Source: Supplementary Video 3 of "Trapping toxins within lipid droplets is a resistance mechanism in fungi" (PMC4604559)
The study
The authors ask whether lipid droplets affect how fungi cope with lipophilic toxins. Their probe is hypocrellin A (HA), a fluorescent perylenequinone that produces reactive oxygen species when lit. They test it on yeasts, including Candida albicans.

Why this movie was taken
It is one of two time-lapses (Videos 2 and 3) of live C. albicans SC5314, grown overnight either in YPD (small lipid droplets) or in YPD with oleate, YPDO (larger lipid droplets). The available caption does not say which culture this is; YPDO seems likelier, but this is unsure. Cells were incubated with HA (2 µg/ml) for 2 min in YPD containing SYTOX (5 µM), a cell-death dye, then irradiated at maximum intensity on a confocal microscope. Red is most likely HA and green SYTOX; the colours are not labelled. Single panel, 17 frames, printed clock from 0 to 40 min; images were taken manually, nominally every 1 or 2 min, so frame spacing may be uneven. No scale bar visible.

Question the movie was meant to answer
Do the HA-treated cells die under light, and if so, when?

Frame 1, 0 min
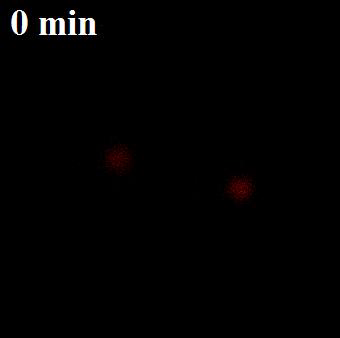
Two Candida albicans yeast cells have taken up hypocrellin A (HA) and still appear to be keeping SYTOX out, so both are probably alive as irradiation begins. HA is lipophilic, so after two minutes it should have crossed the wall and plasma membrane and partitioned into the cell's lipids: membranes and lipid droplets, the organelles that store triacylglycerol and sterol esters inside a phospholipid monolayer. Each cell carries a weak, compact HA signal, somewhat stronger in one than in its neighbour, which suggests that they differ in loading or in depth relative to the focal plane. The signal is too dim and grainy to say whether droplets or membranes hold the dye, so it cannot reveal which culture this is.

Light makes HA generate singlet oxygen and other reactive oxygen species, which act close to where they form. HA in membranes should therefore peroxidise lipids and damage proteins there, while a droplet core might hold the toxin away from such targets; that is the idea under test. SYTOX reports the outcome: an intact plasma membrane excludes it, and once that barrier fails it binds nucleic acids and brightens. Neither cell shows clear SYTOX signal now, which sets the baseline for timing any death.

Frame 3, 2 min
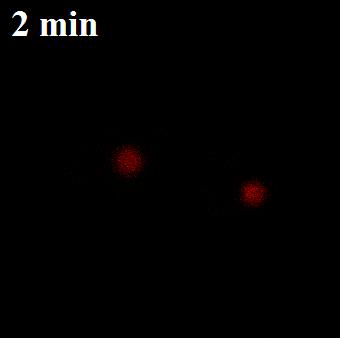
Both cells gain hypocrellin signal during the first minutes of light, while their plasma membranes still appear to exclude SYTOX. Most of the rise comes in the first minute, and the signal then roughly holds. The probable cause is continued uptake: HA fluoresces weakly in water and more strongly in a nonpolar setting, so molecules moving from the medium or wall into cell lipids would brighten each cell. A small focus change could also do this, since both cells brighten together. Photobleaching alone would have dimmed them.

The cell that began dimmer gains more, about 2.4-fold against 1.7-fold, and its total HA now slightly exceeds its neighbour's, although spread over a wider area. The initial difference was therefore not a fixed difference in loading. HA fills one rounded area in each cell without resolved droplets, so its compartment remains unknown. Reactive oxygen species are presumably already forming, but any damage has not visibly breached the membrane barrier by 2 min.

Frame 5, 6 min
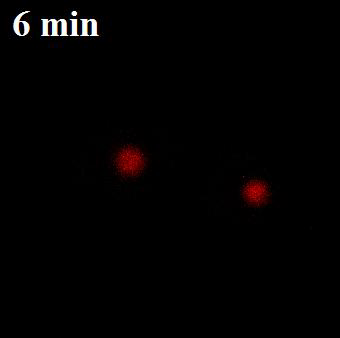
Both cells keep gaining hypocrellin while their plasma membranes still appear to exclude SYTOX. The HA signal climbs by about a third by 4 min and is slightly stronger again by 6 min, so the levelling at 2 min was only a brief pause. A gradual rise in both cells fits the toxin still partitioning from the medium into cell lipids, or moving within the cell into more nonpolar sites where it fluoresces better; slow focal drift could add to it. Any bleaching by the strong light is evidently being outpaced.

Each cell concentrates HA in one compact, round area that is brightest at its centre and has no distinct rim. That pattern suggests a store inside the cell rather than dye lying only in the plasma membrane, but the cell outlines cannot be seen, so the area need not match the cell body, and blur could hide a rim. More HA under light should mean more reactive oxygen species, yet without a SYTOX rise there is no sign of membrane failure by 6 min. Sublethal damage would be invisible here.

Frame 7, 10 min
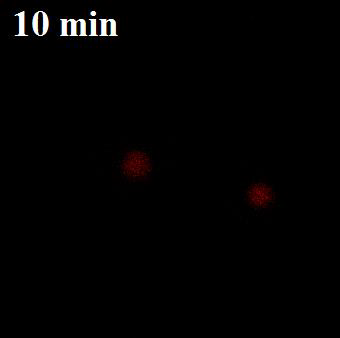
Both cells hold their hypocrellin until 8 min, then lose more than half of its signal by 10 min, while their plasma membranes still show no sign of admitting SYTOX. Steady bleaching, although HA under strong light can be oxidised by the singlet oxygen it makes, would not be expected to spare the signal for two minutes and then cut it in both cells at once. The two cells dim by nearly the same fraction, and their HA areas barely change in size, so a change of focus or of imaging settings between these manually taken images is the likelier cause.

Escape of HA from dying cells is less likely, since a membrane broken enough to spill its contents should let SYTOX reach nucleic acids, and neither cell brightens. HA remains confined to one rounded area in each. By this test both cells are probably still intact at 10 min, though damage short of rupture would be missed.

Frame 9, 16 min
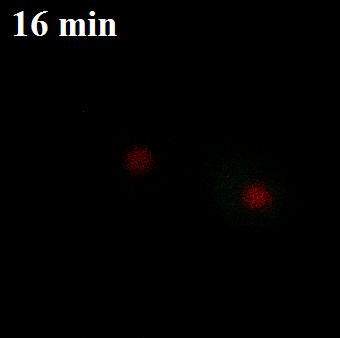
One of the two cells has probably begun to lose its plasma membrane barrier: between 12 and 16 min a faint SYTOX haze appears around its hypocrellin signal, while its neighbour still shows none. The haze is diffuse, as expected if the first dye to enter binds RNA across the cytoplasm as well as nuclear DNA. It is weak enough that leakage may have only just started.

HA also rises in this cell alone, by about 40% and mostly by spreading over a wider area, while its neighbour's falls slightly. That argues against a focus change across the field. A leakier membrane may be admitting more toxin, or HA may be redistributing within the cell.

The SYTOX area is much wider than the HA area and lies mostly to one side of it. If it marks the cell body, HA is concentrated in an internal compartment about a quarter as wide as the cell is long, possibly a large lipid droplet. Out-of-focus glow could exaggerate the difference.

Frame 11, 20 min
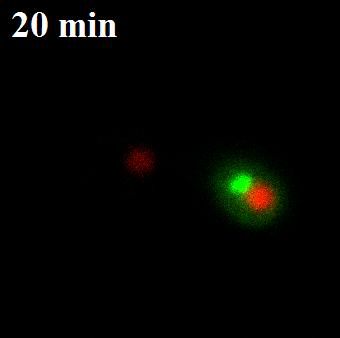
The brighter cell has now lost its plasma membrane barrier and is almost certainly dying: SYTOX fills the cell body and gathers in a compact spot, faint at 18 min and intense by 20 min. That spot is probably the nucleus, where dense DNA binds much dye, while the dimmer surround probably reflects cytoplasmic RNA. This confirms the 16 min haze as the start of leakage, and the speed suggests that slow damage has given way to a wide breach.

Hypocrellin more than doubles in this cell by 18 min and climbs about another quarter by 20 min, probably because the failing membrane admits more toxin; the neighbour's gain is much smaller. The SYTOX spot shows no matching HA, so spillover between channels is an unlikely cause. HA stays in a round body beside the nucleus even after the breach, and SYTOX is weaker over that body than in the cytoplasm around it. A compartment poor in nucleic acid fits a large lipid droplet, though a vacuole would also fit and no droplet marker decides.

The neighbour keeps its weak HA and excludes SYTOX, so equal exposure has not killed both cells together.

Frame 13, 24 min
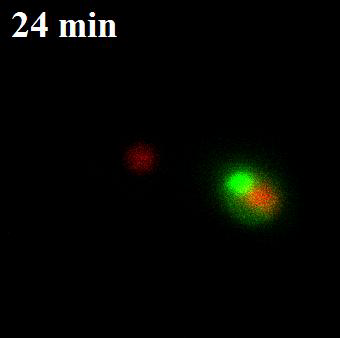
The dying cell keeps admitting SYTOX: the nuclear spot broadens and the cytoplasm brightens modestly from 20 to 24 min. More dye is probably reaching nuclear DNA through the open plasma membrane, or the chromatin is loosening, although glow from a saturated signal would also widen the spot.

The hypocrellin body keeps a round core at 22 min, then looks longer, patchier and more overlapped by SYTOX at 24 min. Its total HA falls only about 10% over the interval, so most of the toxin is still there and wholesale escape is unlikely. Some HA may be leaving the compartment, since its faint signal in the surrounding cytoplasm rises, and reactive oxygen species could have damaged the compartment's boundary. A focus shift or rotation of the dead cell could also stretch the outline and create the overlap, so the movie does not establish a breakdown of the compartment. A lipid droplet and a vacuole both remain possible.

The neighbour's weak, round HA signal rises by about a fifth and it still excludes SYTOX, so membrane failure is confined to the breached cell.

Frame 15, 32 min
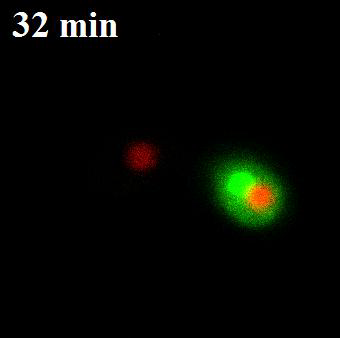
The dead cell keeps taking up SYTOX, which now labels the whole cell body more strongly: the signal around the nuclear spot rises by 28 min and again by 32 min. More dye is probably binding cytoplasmic RNA through the open plasma membrane, and some nucleic acid may also be leaking from the nucleus. The nucleus still stands out as a compact spot, probably too bright to show further gain.

Hypocrellin is again held in a compact, round body beside the nucleus, sharp by 28 min and brighter by 32 min, so the stretched outline at 24 min was probably a focus shift or movement. SYTOX stays weaker over this body than around it, and what overlaps may come from cytoplasm above or below. A round store that keeps HA and largely lacks nucleic acid long after the membrane breach favours a large lipid droplet, though a vacuole remains possible.

The neighbour's HA dips at 28 min and then doubles by 32 min, alongside the dead cell's own dip and rise, so focus or imaging settings probably drive much of the HA change in both. The neighbour still excludes SYTOX at 32 min.

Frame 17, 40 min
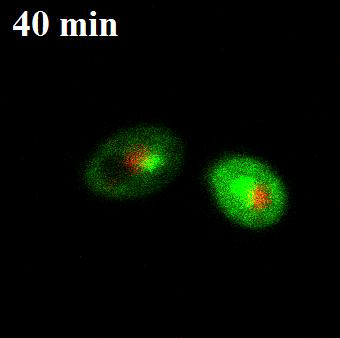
The second cell has now lost its plasma membrane barrier, so both cells have probably died, roughly 20 min apart. SYTOX is barely detectable across its body at 36 min; by 40 min it fills the cytoplasm and gathers in a compact spot, probably the nucleus. A focus change alone is unlikely to explain this, since the first cell's outline was already sharp at 36 min while this one was almost dark. The delay suggests that oxidative damage accumulated to different thresholds or rates, but HA's role cannot be separated from light damage without a control.

Hypocrellin doubles in this cell between 36 and 40 min and appears faintly in its cytoplasm, while the first cell's store does not change. The second cell thus repeats what the first did on breaching, as expected if a failing membrane admits more toxin.

SYTOX also shows that this cell's main HA body is only an internal compartment, partly overlapping the nuclear spot. A SYTOX-poor area on its other side is probably the vacuole, so the HA body looks separate, favouring a lipid droplet over a vacuole.

In the first cell, SYTOX becomes stronger and more even across the cytoplasm. Its HA fell by almost half from 32 to 36 min, but the second cell's fell equally, so focus or imaging settings are likelier than loss from its store.

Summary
Hypocrellin A (HA), a lipophilic photosensitiser, enters *C. albicans* cells and under light should make reactive oxygen species that attack nearby lipids and proteins. SYTOX reports when the plasma membrane fails. Both cells gained HA signal from 0 to 8 min while excluding SYTOX, probably through continued uptake. Both lost more than half of it by 10 min, by nearly the same fraction, so focus or imaging settings are likelier than bleaching.

The first cell showed a faint SYTOX haze by 16 min. By 20 min its probable nucleus was intensely labelled, so slow leakage had become a wide breach. Its HA body roughly quadrupled from 12 to 20 min. SYTOX then spread more strongly through the cytoplasm, while HA stayed in a body beside the nucleus. The second cell excluded SYTOX through 32 min, was barely labelled at 36 min, and was clearly labelled by 40 min, when its HA doubled. SYTOX showed that each main HA body is only about a quarter as wide as its cell is long. Lipid droplets are the likeliest store, without a marker to prove it.

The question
Yes: both cells very probably die during irradiation, the first between about 16 and 20 min and the second between about 36 and 40 min. The timing is clear for these two cells: neither shows SYTOX through 12 min, the first begins leaking by 16 min, and both are labelled at 40 min. SYTOX marks membrane failure, so lethal damage could have come earlier.

The cause is answered only partly. In other work, HA with light made *C. albicans* cells permeable to a similar death dye (PMC6691099), but this movie has no light-only or HA-in-the-dark control, so HA's share cannot be separated from intense light.

The companion Video 2 shows one cell of about the same size in the image, with two HA bodies roughly two-thirds as wide. It admits SYTOX by 2 min. If the scale and light dose match, the larger bodies here support this being the YPDO culture, and later death goes with larger stores. With three cells and no culture label, that link is suggestive only.

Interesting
The HA body adjoins the SYTOX-bright nucleus in both cells at 40 min. In yeast, droplets form on the endoplasmic reticulum and the outer nuclear membrane continuous with it (PMC6371920), so HA may sit in perinuclear droplets. I am moderately sure of the position but less of the identity; a droplet dye, a nuclear marker and z-stacks would test it.

HA brightened in each cell as its own membrane failed, while the other cell's changed much less. HA may have entered faster, or energy-dependent efflux pumps may have stopped. Entry has a precedent: irradiated *C. albicans* took up more of the related hypocrellin B (PMC12071988). Two cells cannot decide, and focus may contribute. Imaging efflux-pump mutants and ATP-depleted cells in low light, with z-stacks, would help.

The two cells failed about 20 min apart, and the later one held at least as much visible HA from 1 to 12 min. Visible stored HA therefore did not predict earlier death; antioxidant capacity, age or HA in unseen membranes may matter more. The delay is clear, but its cause is unknown. Tracking many cells with a lipid-peroxidation sensor and total HA per cell would show what predicts death.

